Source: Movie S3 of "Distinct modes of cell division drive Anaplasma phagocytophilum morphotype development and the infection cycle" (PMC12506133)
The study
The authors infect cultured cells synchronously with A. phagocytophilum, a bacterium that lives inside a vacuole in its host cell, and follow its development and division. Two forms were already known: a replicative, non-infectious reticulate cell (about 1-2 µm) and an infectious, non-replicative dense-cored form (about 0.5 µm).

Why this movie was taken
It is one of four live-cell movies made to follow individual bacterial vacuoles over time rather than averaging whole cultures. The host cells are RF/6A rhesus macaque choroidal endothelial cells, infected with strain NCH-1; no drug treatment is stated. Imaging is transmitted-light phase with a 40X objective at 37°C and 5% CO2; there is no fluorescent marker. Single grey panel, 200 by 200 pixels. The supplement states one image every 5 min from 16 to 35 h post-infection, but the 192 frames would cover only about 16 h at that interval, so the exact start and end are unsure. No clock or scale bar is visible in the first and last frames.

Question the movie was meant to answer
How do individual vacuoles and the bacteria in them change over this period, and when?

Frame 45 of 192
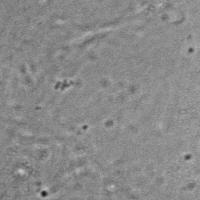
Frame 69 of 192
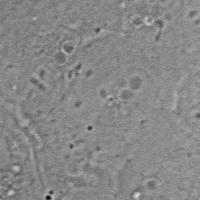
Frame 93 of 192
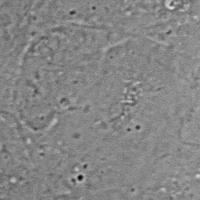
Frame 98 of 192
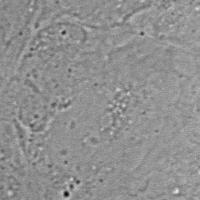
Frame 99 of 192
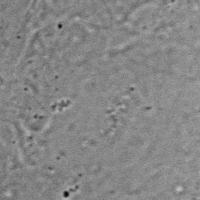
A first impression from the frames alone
Smooth, uniform bodies turn abruptly into packed grains, each within a few images. Frames show bodies with an even interior becoming coarsely granular: the lowest central disc by frame 61, the rimmed upper body between 69 and 71, and the other central discs, the second upper body and the far lower body by 77. Binary fission of *Anaplasma* is known to take hours per round, so one-step granulation does not fit a morula filling up gradually. Inference: one large bacterial mass may grow undivided and then split into many small cells nearly at once, or bacteria too tightly packed to resolve may suddenly loosen. The change occurs in separate places at different times while neighbours in the same image stay smooth, which argues against focus alone.

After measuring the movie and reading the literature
Smooth bacterial vacuoles suddenly turn grainy before release
Six of six smooth round bodies followed in this movie became grainy within about 5 to 45 minutes each; the source paper already labels one of them as Anaplasma changing from its multiplying form to its infectious form and then being released.

What causes the change cannot be tested in this movie: it has no morphotype marker, DNA stain or depth series. What can be tested is whether the change happens and whether it is already known.

Anaplasma phagocytophilum multiplies in vacuoles as reticulate cells, which become small, dense, infectious cells and are released. The first reader saw smooth bodies turn grainy and proposed either one mass splitting at once or packed bacteria loosening.

The change is real in six of six bodies followed: fine texture rises from near background to at least twice background. The lower central disc changes across frames 59-61, the middle disc in a single frame (73-74), the upper pair from about 68 and 74, and the far lower body by 76. Smooth and grainy neighbours share frames, so global focus cannot explain it. But it is less uniform than claimed. Grains inside a kept outline are clear only in the upper pair and marginal in the far lower body. The lower and middle discs lose their outline. The upper-right disc stays within background (1.4-1.6 times) until frame 77, when specks scatter around it (18 to 33), and the rimmed upper body dips at frame 70.

Movie S4 repeats the change in two of two vacuoles followed, although one read up to 2.4 times background beforehand. Movie S1 is partial, and Movie S2 gave no smooth precursor: one clear repeat in three movies.

The source paper already shows this. Fig 3C is this movie, with the upper-right disc marked reticulate to 22 h, dense-cored from 22 h 10 and releasing at 22 h 25, frame 77. The text reports asynchronous conversion, release within 15 minutes, and a seemingly uniform shift within a vacuole. Only one of my six bodies carries that label; applying it to the others is inference.

The single-mass idea is contradicted indirectly: other vacuoles hold about ten separate bacteria at 16 h, and electron microscopy shows reticulate vacuoles full of individual cells. Crowded pale cells in a 3-4 µm vacuole could look smooth with a lens resolving about 0.45 µm. Loosening remains possible, alone or alongside conversion. Against using texture as proof, a 16 h vacuole already looks grainy in phase.

Five of six bodies changed within about 45 minutes, but no test of coordination was made and Movie S4 counts against it. This is a sound observation, already reported.

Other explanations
1. One undivided mass splitting at once (reader's first idea): about 2%. For: smooth look. Against: Hoechst gives medians of about 10 bacteria per vacuole at 16 hpi and about 23 at 26 hpi (10 vacuoles each, Fig 7C-D); electron microscopy shows separate cells and binary fission (Figs 5A-B, 9A); swollen cells are shown after MreB inhibition (Fig 9C-D). None is the filmed vacuole, so the refutation is indirect.
2. Loosening, swelling or opening without a change of form (reader's second idea): about 13% as sole cause, and a likely component of the best explanation. For: outline lost in 2 of 6; a Movie S4 vacuole later enlarges. Against: electron microscopy links spacing with dense cores. Not separable in these movies.
3. Focus, splice or display artefact for all six: under 2%; smooth and grainy neighbours share frames. A local depth shift of a single vacuole is not excluded.
4. Host vesicles or lipid bodies: about 3%. For: no DNA label. Against: one body is identified by the authors, and specks appear around it.

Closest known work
Nearest, opened: PMC12506133 (source): same movie and event. Left as new: only texture timing for five unlabelled neighbours, a detail rather than a finding.
PMC9765717 (opened, passages): same host cell line; conversion measured in bulk by APH1235:P44, no live texture in those passages.
PMC13293403 (opened, passages): A. phagocytophilum release and actin; no smooth-to-grainy change in those passages.
PMC2769264 (opened, passages): Chlamydia cycle by interference-contrast time-lapse; different organism.
PMC10294633 (not opened, abstract only): non-binary fission in Bdellovibrio, the analogue of the one-mass idea.

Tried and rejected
The automatic tracker jumped between discs and was discarded for hand-placed centres. Global focus or contrast was rejected by smooth neighbours and a steady frame median. The one-mass reading was rejected on indirect evidence. The frame-77 jump of the upper-right disc was not counted as pure granulation because specks scatter then; the speck count is also noisy later (28 at frame 82). Searches found no closer match.

